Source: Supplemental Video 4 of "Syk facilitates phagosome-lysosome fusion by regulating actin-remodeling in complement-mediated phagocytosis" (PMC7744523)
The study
The authors knock out Syk with CRISPR/Cas9 in human HL60 leukaemia cells, differentiate the cells into macrophage-like cells with vitamin D3 and TPA, feed them complement-opsonized particles, and compare what happens to the phagosomes with that in parental cells.

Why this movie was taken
It is the Syk-knockout half of a pair; the parental cells are in Supplemental Video 3. Living cells were given opsonized, heat-killed Candida albicans yeasts for 15 min, unbound yeasts were washed off, and the cells were filmed by confocal microscopy. Left panel: DIC (transmitted light). Right panel: fluorescence, with SiR-actin (F-actin) in magenta and LysoTracker Green (acidic compartments such as lysosomes) in green. Images were taken every 60 s, from 15 to about 57 min after yeast addition; the printed clock runs from 0 to 41 min. Scale bar 5 µm.

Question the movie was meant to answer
In cells without Syk, how do the F-actin signal around a yeast-containing phagosome and the LysoTracker signal in and near it behave over time?

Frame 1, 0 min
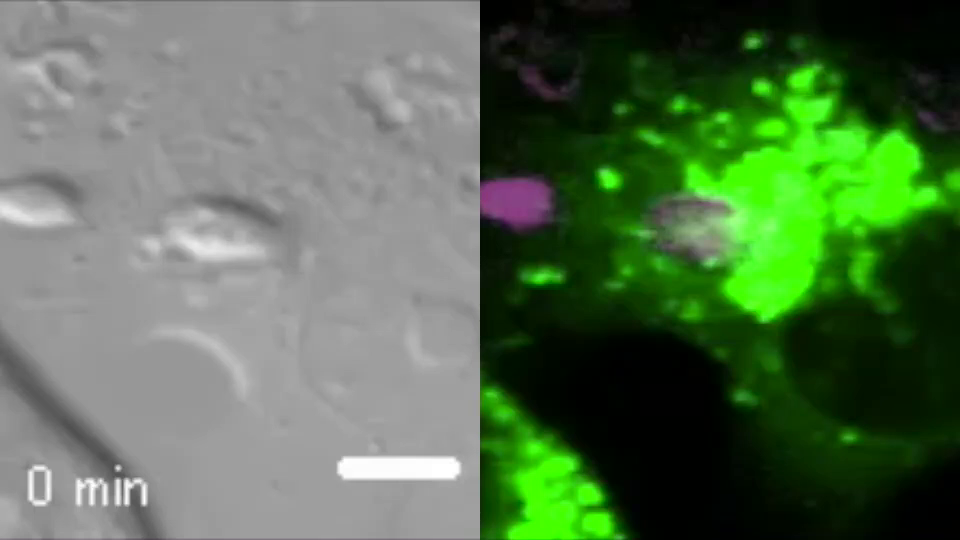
This is a macrophage-like HL60 cell without Syk, filmed 15 min after it met complement-coated, heat-killed *Candida*. Macrophages recognise the iC3b coat mainly through the integrin CR3, which links to actin and draws the particle in. In phagocytes generally, F-actin around the phagosome is then dismantled, endosomes and lysosomes fuse with it, and V-ATPase acidifies the lumen. Syk relays signals from ITAM-bearing receptors and some integrins, so the experiment asks whether actin clearance and lysosome delivery keep their usual timing without it.

The cell already has a large acidic store: LysoTracker-positive vesicles are packed into a dense cluster against one flank of the central yeast, with scattered vesicles beyond. The smooth, LysoTracker-poor oval nearby is probably the nucleus. The yeast appears to lie within the cell, but one optical plane cannot prove the phagosome is sealed. SiR-actin signal covers the yeast and is no stronger at its rim, so an actin coat cannot yet be told from dye within the yeast. LysoTracker overlaps it weakly, most on the side facing the cluster. That could mean early fusion and acidification, or just lysosomes docked above, below or beside it.

A second yeast nearby is filled uniformly with SiR signal; an actin coat should form a rim, so dead yeast probably also take up the dye. Central signal therefore needs cautious reading.

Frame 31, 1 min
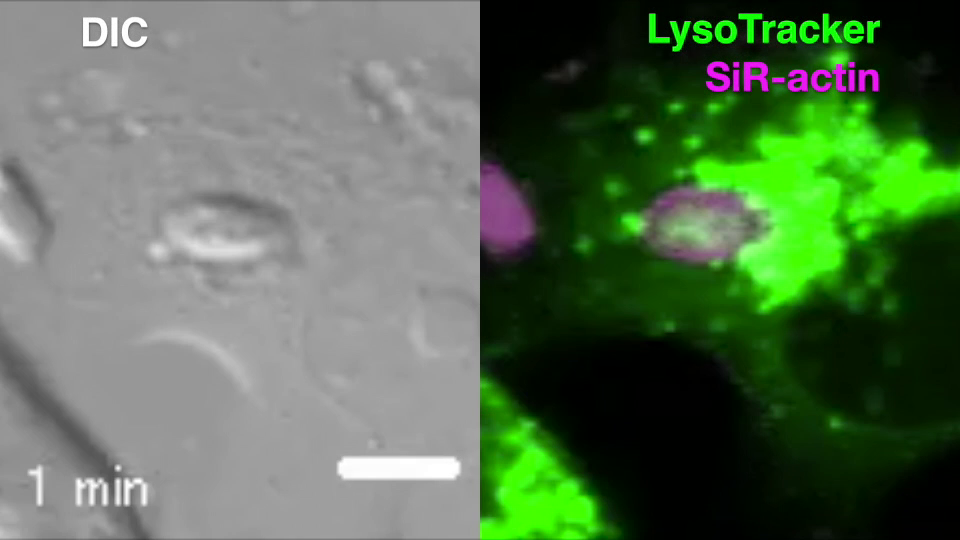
The lysosomes are being rearranged around the yeast within a single minute. The dense cluster has changed outline and drawn back slightly from the yeast's near end, and many scattered vesicles have changed place. Lysosomes generally shuttle along microtubules by dynein and kinesin, so their transport probably continues without Syk.

SiR signal now covers the whole yeast and looks like a rim only where LysoTracker is absent, so it could be an F-actin coat, dye inside the dead yeast, or both. LysoTracker sits in the middle but is weak, far below the brightness of the lysosomes. That might be slight acidification, or dye held by the yeast and vesicles lying above or below it; it does not yet show lysosome fusion. The yeast is sharper in DIC too, so a small focus shift may have brought more of it into the plane.

The neighbouring yeast has swung round and shifted away, so it is probably only loosely held. Its still-uniform SiR signal, with almost no LysoTracker, strengthens the case for dye uptake by dead yeast.

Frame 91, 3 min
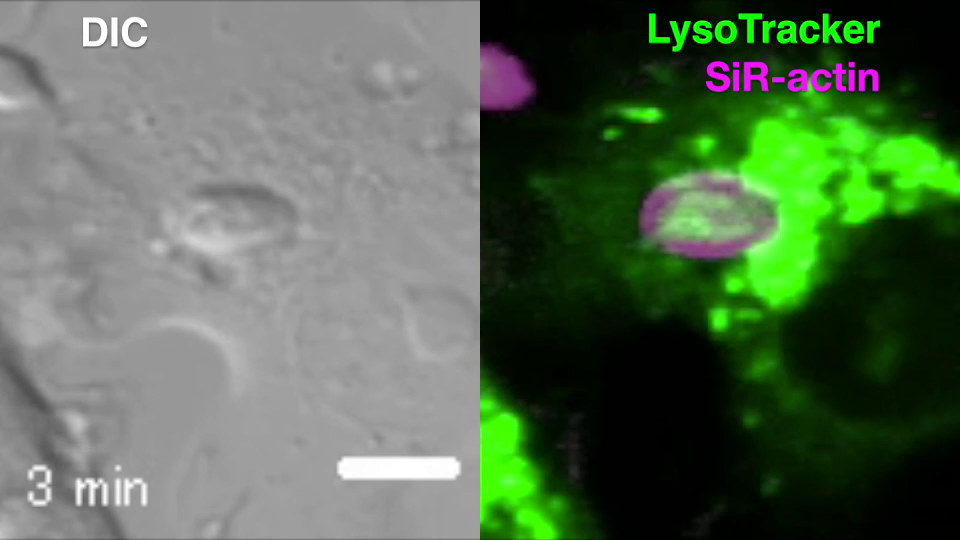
The phagosome now shows an F-actin coat lying outside the yeast. The SiR-positive zone has widened to about 3.5 µm across, broader than the yeast's DIC outline, so dye inside the yeast cannot explain all of it. A focus change may have helped to reveal it. Between coat and yeast there is no dark gap, so the two SiR sources still merge. A coat at this stage is the expected remnant of actin-driven uptake.

LysoTracker signal has spread from a central patch along most of the yeast but has hardly brightened, and it stays far weaker than the lysosomes. In the parental movie a coated yeast carries the same weak signal before it becomes strongly acidic, so this is probably an early phagosome with little lysosome delivery. The loose yeast shows almost none, so ingestion does seem to matter. A vesicle touching the yeast's far pole has disappeared, but it may have fused or left the plane.

The lysosome cluster has drawn back from the yeast's upper side but still abuts one end. Streaks have appeared, probably lysosomes moving during the scan or tubular ones. The neighbouring cell has started to ruffle: a bump rises on its border at 2 min and thin folds reach into the gap by 3 min, with faint SiR signal beside them.

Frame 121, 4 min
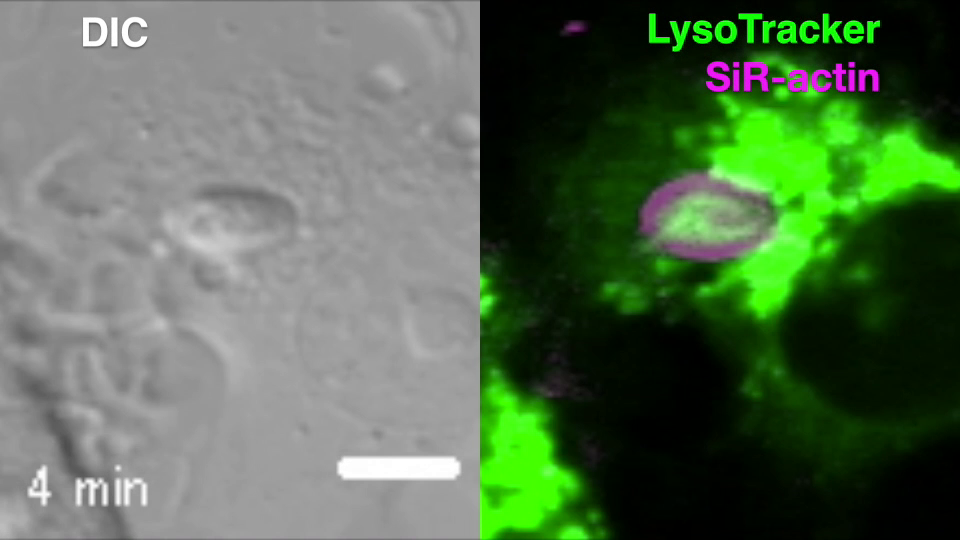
The neighbouring cell's ruffling has spread vigorously. The bump and thin folds of the last two minutes have become overlapping folds that cross the gap toward the yeast-containing cell, probably driven by Arp2/3-dependent actin assembly. Faint SiR patches lie in this area, as ruffle F-actin would. If this cell also lacks Syk, its surface actin can still reorganise within a minute. These ruffles are far dimmer than the SiR signal at the yeast, much of which may be dye held by the yeast itself, although the outer zone extends beyond the yeast and so probably includes an actin coat.

The phagosome has changed little: its SiR coat is still thick on both long sides, and the LysoTracker signal inside remains weak beside the lysosomes, with no sign of strong acidification. The lysosome cluster has spread back along the yeast's upper side, and vesicles have appeared beneath it. The earlier retreat was therefore temporary, although the more sharply outlined nucleus suggests some focus change. The loose yeast has almost left the view, consistent with weak attachment.

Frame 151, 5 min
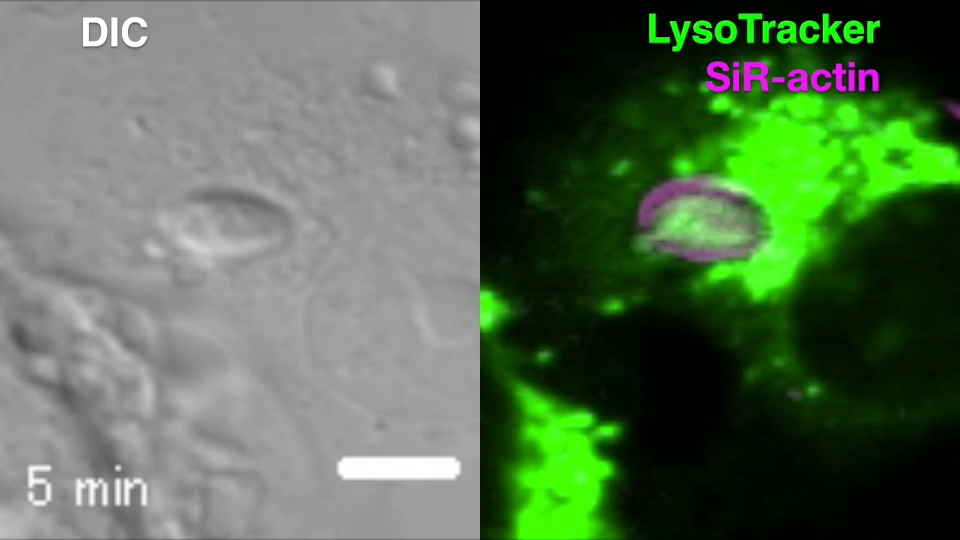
The ruffles on the neighbouring cell are short-lived: within a minute the open folds have flattened or pulled back into a crumpled region nearer the cell body. The faint SiR patches that accompanied them have almost vanished, which supports reading them as ruffle F-actin that has since disassembled or moved out of the plane. That cell's lysosome mass has also changed shape, now tapering along one border, as expected if the whole edge is being reshaped.

The phagosome stays weakly LysoTracker-positive, a little more evenly across the yeast but still much dimmer than the adjoining lysosomes. A small LysoTracker-positive spot now shows at the pole away from the main cluster. DIC has a small round body at that pole, so the spot is probably a bud on the yeast rather than a docking lysosome. The SiR coat persists along the sides but looks thinner beneath and weak at the cluster-facing end. One frame cannot separate local actin loss from a tilt or focus change of dye-stained yeast.

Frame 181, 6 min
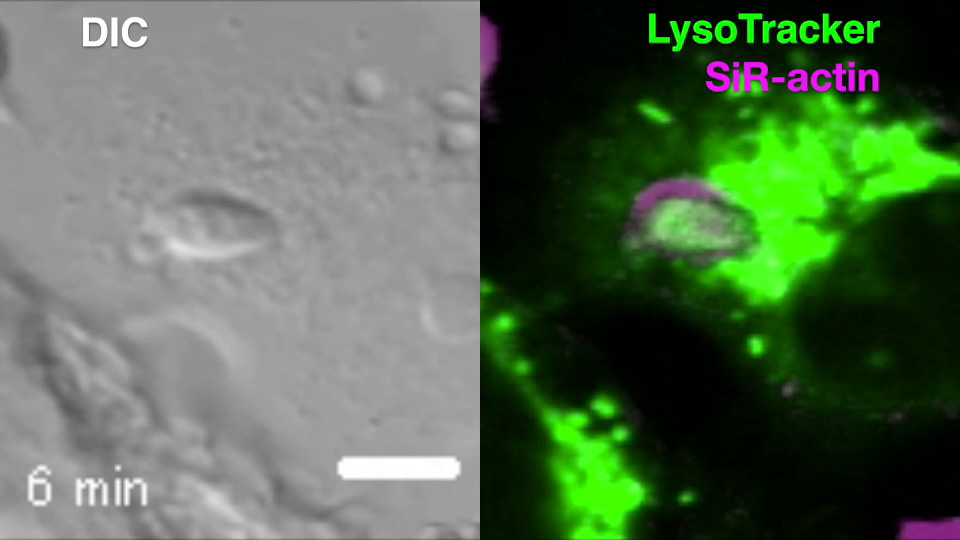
The phagosome's SiR coat becomes more lopsided. The band along the yeast's lower side, already thin, falls to less than half its brightness and leaves patchy remnants, whereas the crescent on the opposite side persists. Local F-actin disassembly could do this, but the yeast has also shifted slightly and looks narrower in DIC, so a tilt of dye-stained yeast is another explanation. LysoTracker inside stays weak with no clear gain, although the lysosome cluster remains pressed against one end: contact has not led to visible fusion or strong acidification. The spot at the opposite pole has dimmed.

The neighbouring cell's folds are condensing. They now form a crumpled band along its border, with a soft-edged sheet still reaching into the gap, so the cell is probably withdrawing its ruffles. Its lysosome mass has narrowed and single vesicles have separated from it, some lying along the cell border, suggesting transport or a changing cell shape.

Other SiR-positive bodies at the field margins, probably loose yeasts, lack clear LysoTracker, again supporting dye uptake by yeast.

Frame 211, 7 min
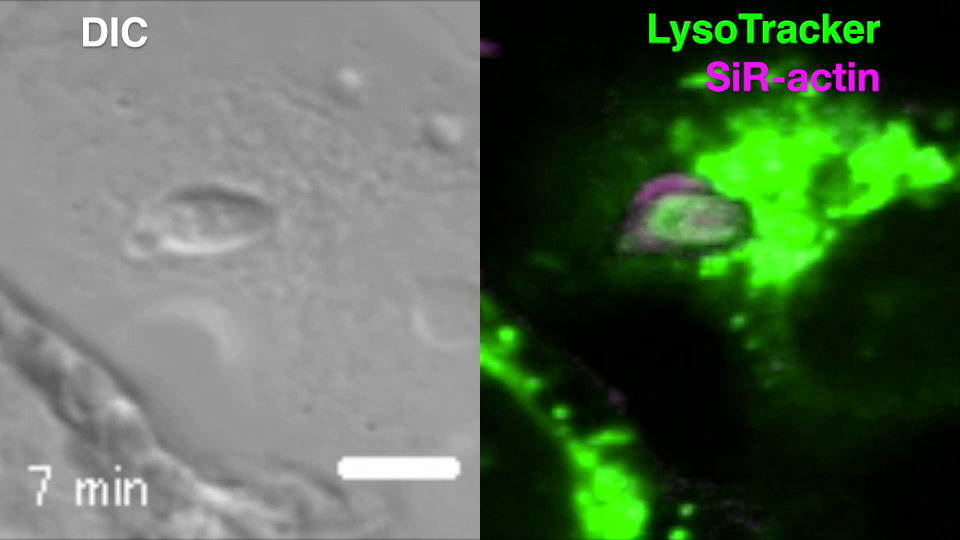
The neighbouring cell is pulling its margin in: where folds reached into the gap a minute ago, DIC now shows a nearly straight, sharp border. Faint SiR puncta dot that border, as cortical F-actin would, and its vesicles are strung out just inside it, as expected if the cytoplasm there has narrowed.

The phagosome keeps its weak LysoTracker signal, with no gain, and still looks like an early, barely acidified compartment. The remaining SiR crescent has shortened slightly and the lower side is almost bare, which could be slow actin loss or further tilting of stained yeast. Lysosomes stay crowded at the same end, and one has appeared against the yeast's lower side, though contact alone does not show fusion. At the opposite pole, DIC resolves a small round body where mixed LysoTracker and SiR signal sits, probably a bud.

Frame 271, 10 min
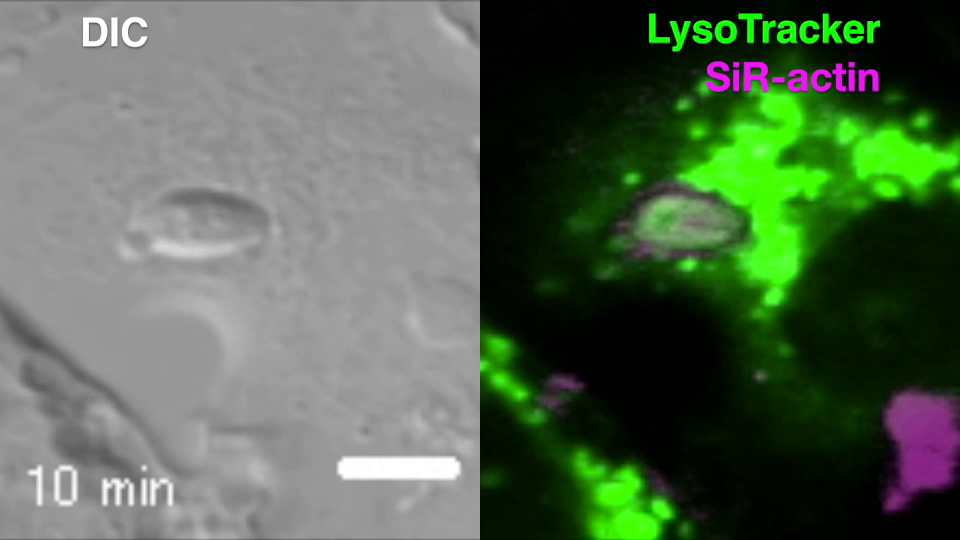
The phagosome has probably lost part of its surrounding F-actin, but its lumen has not become more acidic. The thick SiR crescent on its upper side shrank to a small cap within about a minute, and by 10 min only a thin, patchy rim is left, roughly half as bright as before. The yeast's DIC outline has barely changed, so tilting is now less convincing, though a small focus change remains possible. The remaining rim could be residual actin or dye held in the yeast wall. LysoTracker inside the yeast looks more even but no brighter, still far below the lysosomes beside it.

The lysosomes are regrouping. Their cluster has narrowed into a column against the yeast's end and parted from a second group beside the nucleus, while small vesicles dot the cytoplasm around the yeast, so transport continues without Syk.

The neighbouring cell has a new SiR patch at its margin and a new lobe farther along in DIC, probably fresh ruffling. A SiR-bright body, probably loose yeast, has drifted in without LysoTracker signal.

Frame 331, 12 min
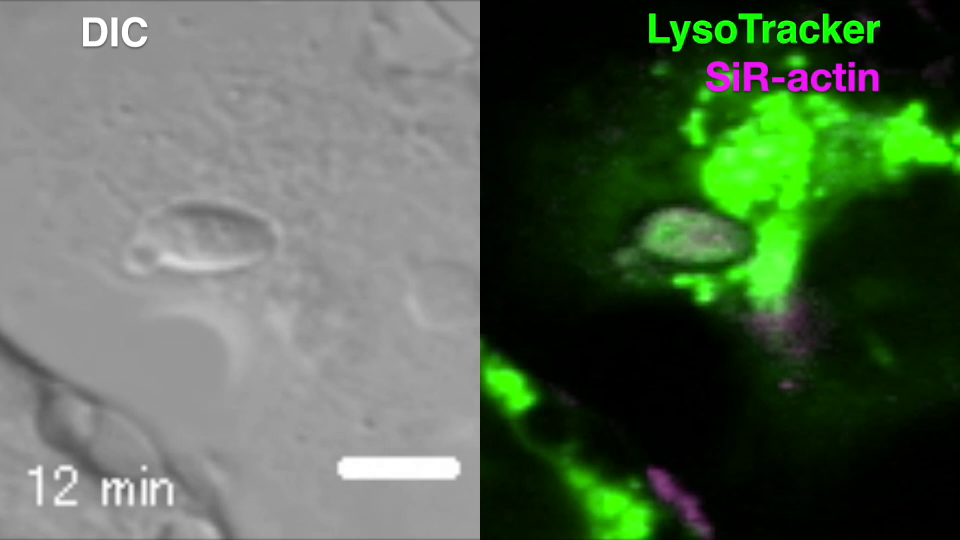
The phagosome has now shed nearly all the SiR-positive coat around its yeast. The patchy rim lingered longest near the bud-bearing pole at 11 min; by 12 min a dark margin separates the yeast's interior from the cytoplasm. SiR signal inside the yeast persists, so the outer layer was probably F-actin and the inner signal dye held by the dead yeast. A small focus change, hinted at by the altered DIC outline, could exaggerate the loss. In the parental movie the coat thins at nearly the same time, mostly between 10 and 14 min, so this first clearance does not appear to need Syk.

The lumen still shows only weak LysoTracker signal, so losing the coat has not yet been followed by acidification. Lysosomes have condensed into a rounded mass above the yeast and a column at its end, while vesicles gather beneath it, without visible fusion.

A diffuse SiR patch has appeared beyond the column, where DIC shows faint new texture, perhaps a surface ruffle. The neighbouring cell's edge has rounded folds and a new SiR strip, consistent with renewed cortical actin assembly.

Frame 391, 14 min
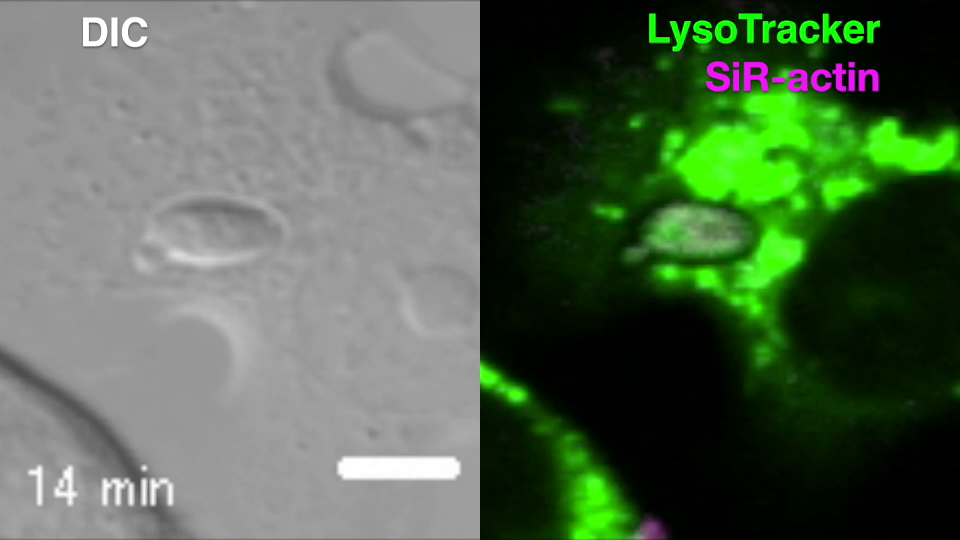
The phagosome stays stripped of its SiR-positive coat for two more minutes without becoming more acidic. A dark margin still surrounds the yeast and no rim has reformed, so the loss is more than a one-frame focus change. That margin, free of both dyes, may be largely yeast wall. LysoTracker inside the yeast stays at its earlier weak level. The parental yeast has begun to brighten by this time, as its own coat thins, so lysosome delivery seems to lag here although actin is out of the way.

Lysosomes are dispersing locally. The column at the yeast's end has shortened and broken up, and vesicles now run in a string through the cytoplasm between nucleus and cell edge, probably along microtubules. Others line the yeast's lower side, but none visibly fuses.

The SiR patch beyond the column had vanished by 13 min, along with its DIC texture, which fits a short-lived ruffle, although the sharper nuclear outline suggests that focus also moved deeper. The neighbouring cell's folds have smoothed and its SiR strip has shrunk to the end of the visible edge. Beyond the lysosome cluster, an irregular, clear space framed by folds at 12–13 min has become smooth-edged and narrowed to a tail, probably fluid being enclosed by a ruffle to form a macropinosome.

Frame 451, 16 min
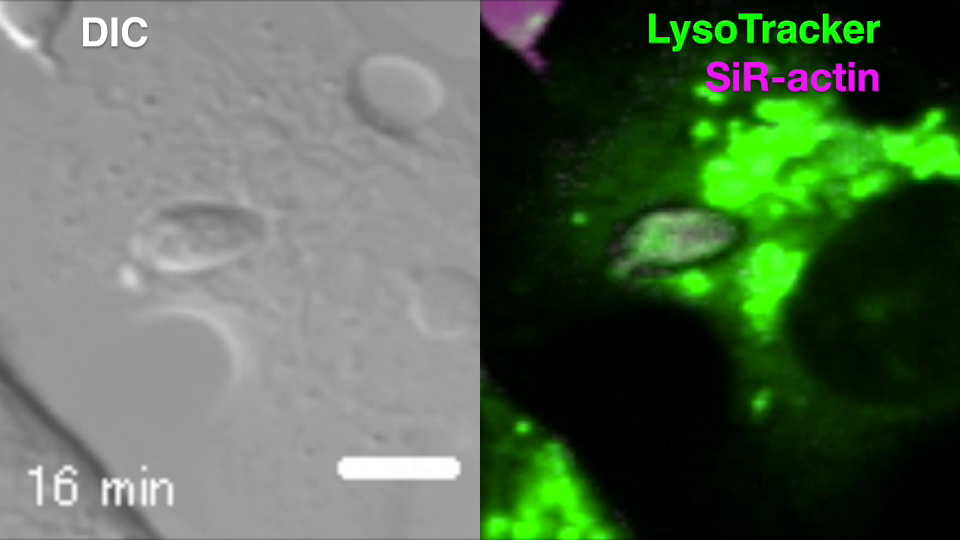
The phagosome remains bare of actin and still fails to acidify further, while the lysosomes around it regroup. LysoTracker persists weakly inside the yeast, a little stronger toward the bud, with no overall gain after about four minutes without a coat; the parental yeast is brightening quickly at this stage. Actin clearance alone therefore seems not to be enough for lysosome delivery in this cell. Only faint SiR specks mark the margin near the bud pole, too little to show renewed actin assembly.

The lysosome column has drawn off the yeast's end and compacted beside the nucleus, leaving a clear gap. The string between nucleus and cell edge has thinned to a single vesicle, and outliers above the yeast are fewer. Net dynein-driven transport toward the nucleus could explain this, though some vesicles may have left the plane. Beneath the yeast, several vesicles have given way to one larger spot, which might reflect clustering or fusion with each other.

The clear space beyond the cluster has lost its tail and rounded into a closed oval, smooth in DIC and free of both dyes, as a newly sealed, not yet acidic macropinosome would. The neighbouring cell's SiR strip has disappeared, and its vesicles have spread into a broader group.

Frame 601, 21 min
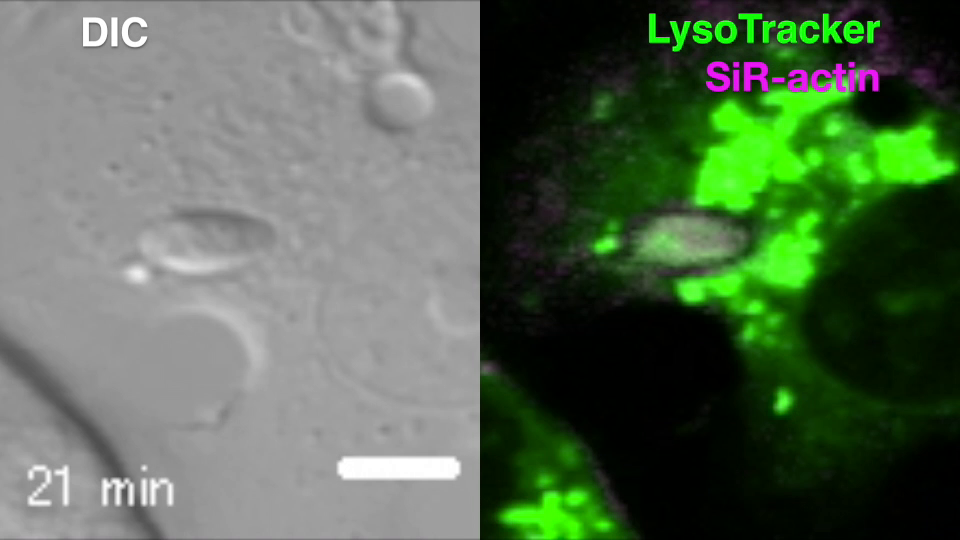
The phagosome is starting to regain a little F-actin while its lumen stays only weakly LysoTracker-positive. A faint SiR outline borders the dark margin from about 18 min, far weaker than the original coat. A SiR haze appeared in the outer cytoplasm at about the same time, so the focal plane may be catching more cortical F-actin, or more dye may have loaded. LysoTracker in the yeast has not risen, whereas the parental yeast becomes as bright as its lysosomes by 18–20 min. This is the clearest sign so far that phagosome acidification is impaired here.

Lysosomes are not the missing supply. The gap at the yeast's nucleus-facing end has filled with small vesicles, the single spot beneath it has become a short row, and from 19 min vesicles sit at the bud pole. Microtubule-based delivery probably drives this, so the block may lie at docking or fusion rather than transport.

The dye-free oval keeps shrinking, as a macropinosome losing fluid would, without becoming acidic, and irregular folds beside it at 21 min suggest new ruffling. A SiR-positive body crossed the dye-free area below the yeast and vanished by 20 min, suggesting that area is fluid-filled, probably a gap between cells.

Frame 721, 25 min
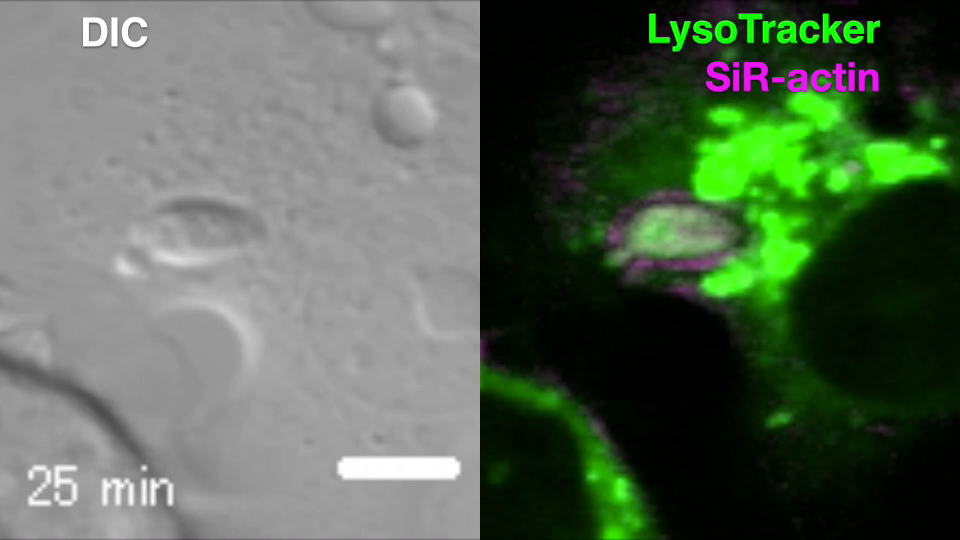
The phagosome is probably regaining an F-actin coat. The faint SiR outline has strengthened since 22 min, most clearly along the yeast's lower side and, by 25 min, around the bud pole. It lies outside the dark, wall-like margin, where actin on the phagosome membrane should be, so dye held in the yeast is an unlikely source. The SiR haze in the outer cytoplasm fades over the same minutes, so a general rise in dye or a shift toward the cortex explains the coat less well than local assembly, although SiR has also sharpened at the cell margin beneath. Transient, repeated actin assembly ("flashing") is known on phagosomes in other cells and has been proposed to prevent lysosome fusion (PMC7946854).

LysoTracker inside the yeast stays weak, whereas the parental yeast is by now as bright as its lysosomes. The row of vesicles beneath it has gathered into one rounded mass just outside the SiR band, while vesicles at the bud pole have faded; none visibly fuses.

In the neighbouring cell, a large dye-free oval, probably its nucleus or a vacuole, has come into view, with lysosomes confined to the narrow cytoplasm beside it.

